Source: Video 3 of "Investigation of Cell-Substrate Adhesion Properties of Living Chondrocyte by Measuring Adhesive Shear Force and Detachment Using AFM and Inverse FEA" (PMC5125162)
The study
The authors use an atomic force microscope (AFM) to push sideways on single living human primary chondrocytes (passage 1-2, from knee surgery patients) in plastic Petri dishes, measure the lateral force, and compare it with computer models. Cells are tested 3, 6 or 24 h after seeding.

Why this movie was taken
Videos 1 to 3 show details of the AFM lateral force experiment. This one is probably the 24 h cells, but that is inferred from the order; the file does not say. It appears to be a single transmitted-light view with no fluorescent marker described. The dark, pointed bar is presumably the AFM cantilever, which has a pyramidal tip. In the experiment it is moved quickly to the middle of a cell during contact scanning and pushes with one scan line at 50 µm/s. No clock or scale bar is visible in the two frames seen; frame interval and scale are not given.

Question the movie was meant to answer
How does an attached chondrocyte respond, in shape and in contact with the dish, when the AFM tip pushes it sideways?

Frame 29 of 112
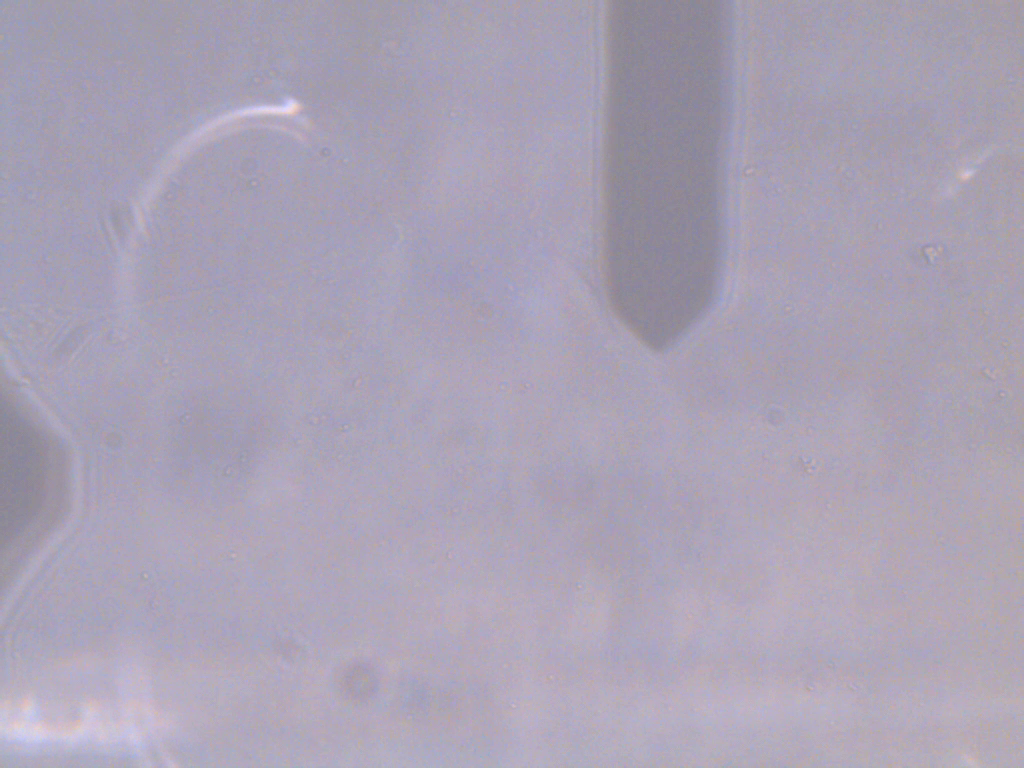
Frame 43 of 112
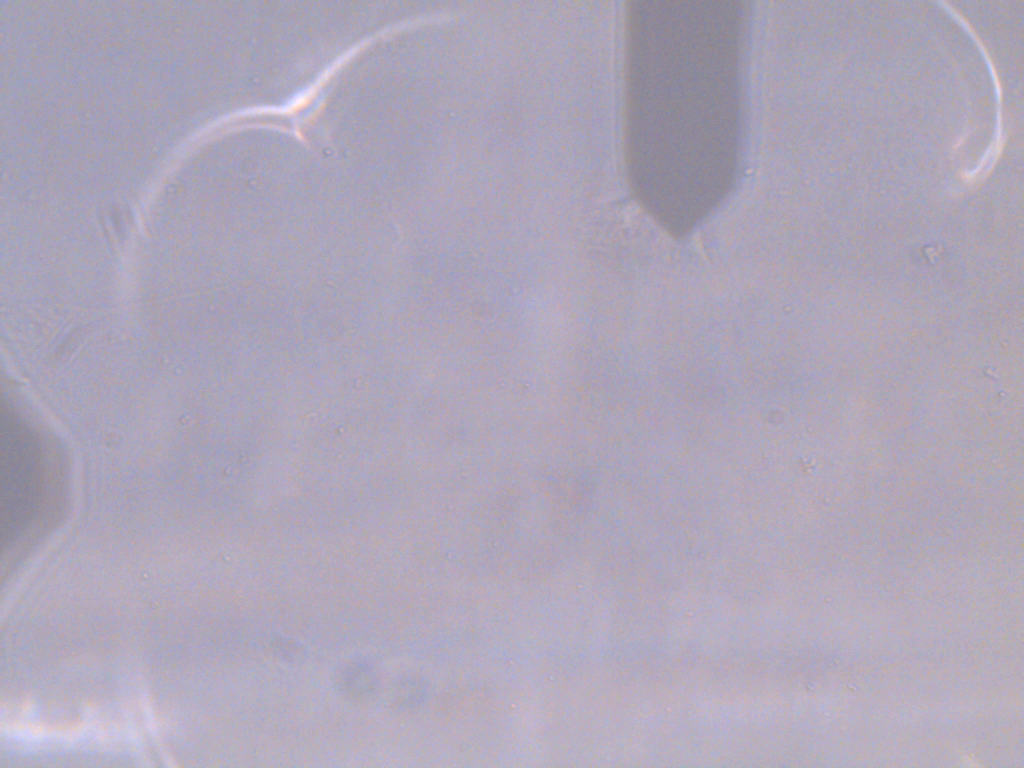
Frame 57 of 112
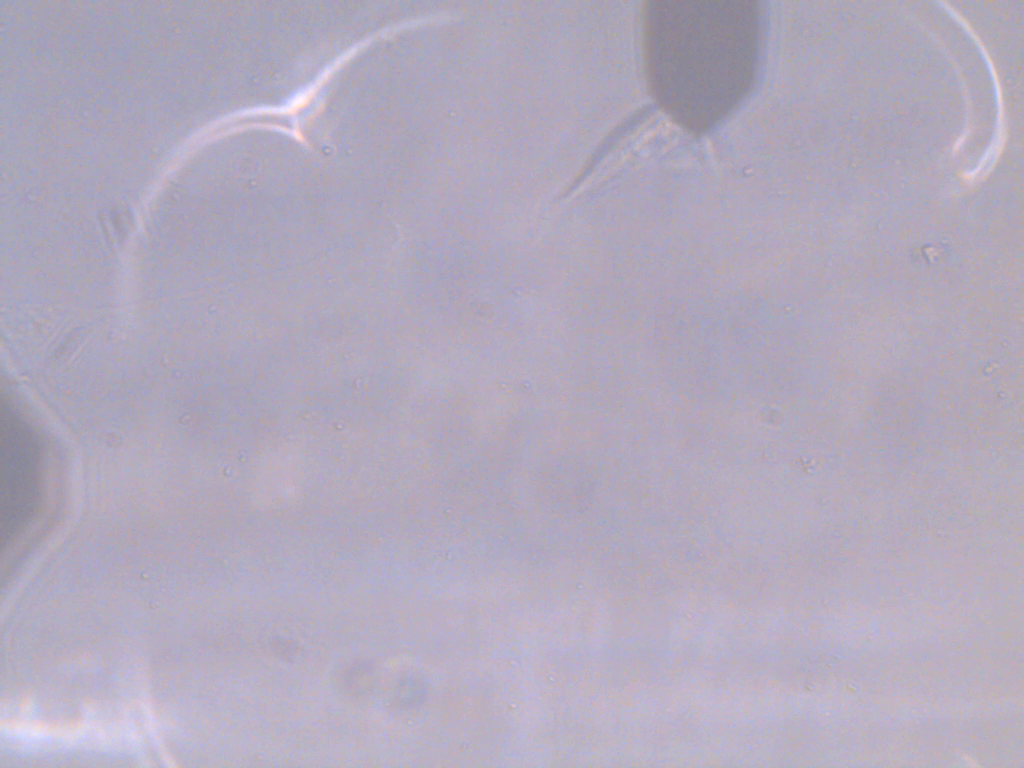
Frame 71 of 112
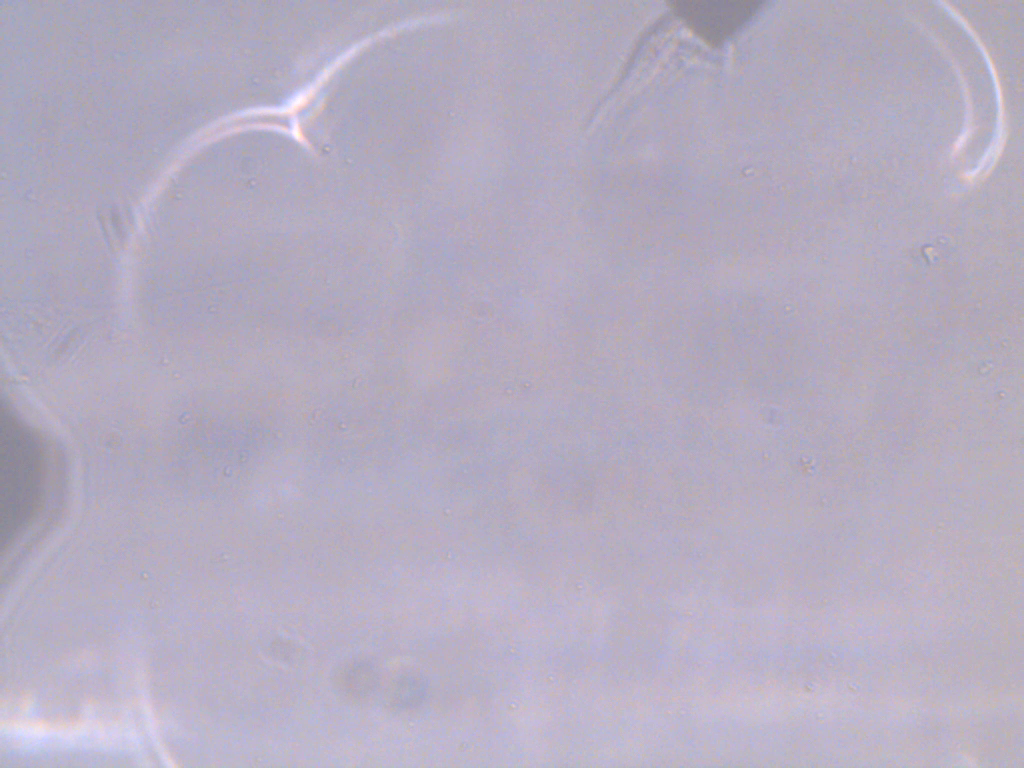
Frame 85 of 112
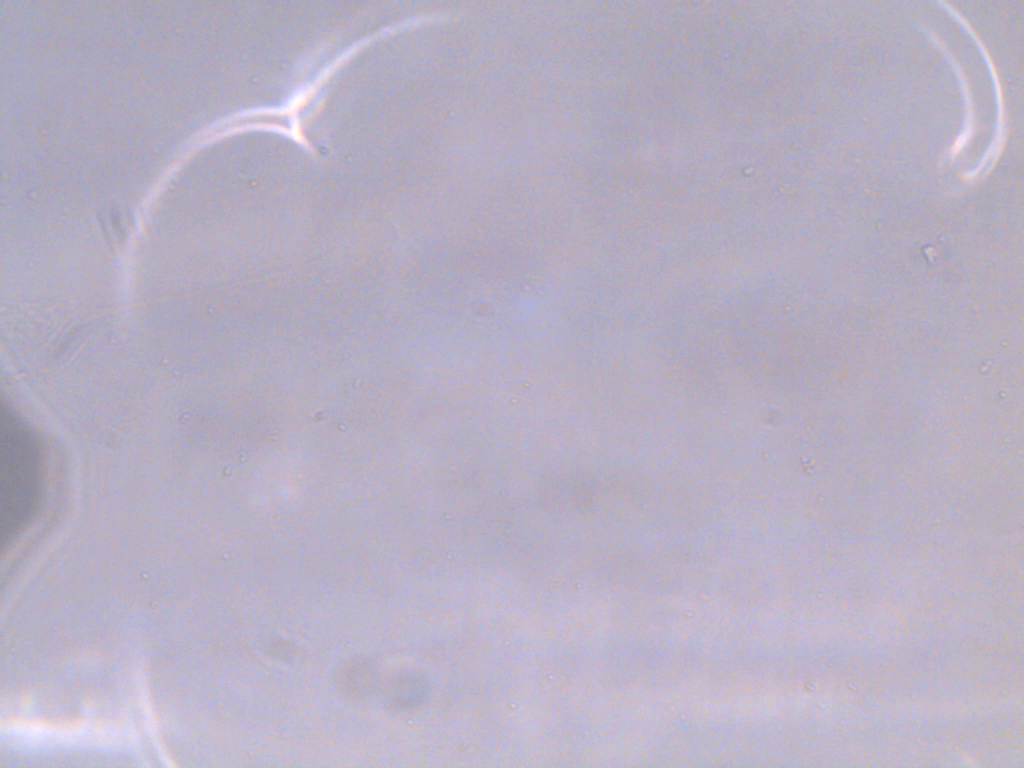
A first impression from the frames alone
Two anchors fail in sequence, and the one in line with the pull goes first. Frames show the strand trailing almost straight behind the tip losing most of its length between about frames 51 and 57. The oblique spindle keeps its far end nearly fixed until about frames 61 to 64, then lets go. Inference: detachment is a series of discrete anchor failures separated by several frames, not one shear event across a contact area. The strand aligned with the pull probably takes the most direct load, so geometry may set the order as much as bond strength. In a force trace this would appear as separate drops, whereas a single detachment force would hide it.

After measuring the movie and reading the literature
A pushed cell lets go strand by strand
When a probe drags one spread cartilage cell along its dish, the cell edge peels, then one stretched tail snaps back and a second tail on the other side lets go about eight frames later; why that tail goes first could not be determined from the movies.

What could not be tested comes first: there is no force trace for this cell, no adhesion label and no clock or scale, so neither the predicted force drops nor the nature of the anchors can be checked.

The sequence itself is real in this one 24-hour chondrocyte. Two tails run from the lever to the dish on opposite sides of the tip. The far end of the right-hand tail stays put until frame 52. Between frames 52 and 54 it moves 67 px while the lever moves 17 px; the tail shortens from 92 to 41 px and then to a stump of about 30 px. The stump stays sharp, so it did not simply leave focus. The left-hand spindle holds its far end until frame 60 and is then dragged along with little recoil. The gap is eight file frames. Duplicated frames cost at most one frame, and drift is negligible.

'Two anchors' is a simplification: before either release, the lower-left border peels and a faint third strand is lost.

The cause of the order is open. The first tail was 25 degrees off the pull axis, the spindle 51 degrees, but the spindle had turned to 27 degrees when it let go. In V-1 the more aligned side also moves first, but the two sides differ by only 6 degrees and about 4 frames. In V-2 a less aligned strand peels earlier, although visibility is poor. My own alternative, that the shorter arm fails first, held in the main movie and failed in V-1; the idea that both arms fail at equal stretch depends on the starting frame. In the main movie the first tail is thinner, but in V-1 the thick one goes first. Alignment, stretch and adhesion strength cannot be separated with these cells.

The paper says spread cells are 'peeled off' and points to these videos, without describing separate releases. Its typical 24 h force curve has a peak, a shoulder and a second fall, so the refutation 'one smooth peak' is not met, but the curve is not tied to this cell.

Sequential rupture of adhesion sites in a sheared cell is already established; Huth et al. measured it with traction maps and call it well established. This is one more example in a different cell type. What remains worth doing is synchronised force and video with the contact point varied on purpose.

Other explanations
1. Alignment with the pull sets the order (first reader; about 25%). FOR: the first strand to go was the more aligned one at that moment in 2 of 2 movies with usable timing: 25 v 51 deg (main, f52), 23 v 29 deg (V-1, f63). AGAINST: the V-1 difference is within what hand-read end points can resolve; in the main movie both strands were at nearly the same angle at their own release (25 and 27 deg); in V-2 a lower-left strand at 33 deg peels at f67-87, before the right strand at 27 deg is seen to move from f89, though V-2 visibility is poor. Alignment cannot be separated from stretch: an aligned strand is also stretched faster (2 of 2).
2. Unequal adhesion area or strength (about 35%, not exclusive). FOR: in the main movie the first strand is visibly much thinner. AGAINST: in V-1 the thick right-hand tail moves first; no adhesion label.
3. Shorter arm fails first (about 10%): 1 of 2, a check.
4. Strand tearing instead of adhesion failure (about 20%). FOR: sharp recoil. AGAINST: no visible remnant, but contrast is low.
5. Focus artefact (under 3% for the first release): the end moves in the lab frame and stays sharp. It may explain the 7-10 px outward creep of the spindle end at f58-60.
6. Duplicate frames: blur timing by at most one frame.

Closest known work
PMC8964583 (Huth et al. 2021; opened, passages read). SAME: a needle shears an adherent cell until it detaches; adhesion patches rupture in sequence, load is unequal, and load on nearly all other patches rises after a rupture. It states 'It is a well-established fact that focal adhesions rupture successively under external forces', citing Selhuber-Unkel 2010 (not opened). DIFFERS: fibroblasts on soft gel at 5 um/s with zyxin label and force maps; loading did not simply follow proximity to the needle. LEFT AS NEW: only that the same kind of sequence is visible in one 24 h chondrocyte on plastic pushed at a stated 50 um/s, unlabelled.
PMC6857480 (review, opened): peel-off with sequential bond loss v lift-off.
PMC13342227 (opened): AFM lateral detachment of neurites, force peak matched to visual release.
PMC9018134 (opened): AFM lateral detachment of single filopodia in fixed cells.
Other hits seen as abstracts only.

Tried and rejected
Shorter-arm and equal-stretch explanations: tested and not upheld (1 of 2; baseline-dependent). Generic ridge tracking leaked into background on most left-side frames; replaced by kymographs along fixed rays. Lever speed as a force proxy: rejected, as it varied several-fold before visible contact. Remnant at either anchor: none visible, weak negative. Matching the Fig. S-1 24 h field to this movie: failed. Fig. 2 was not aligned with the movie: no clock, no scale, cell not identified.

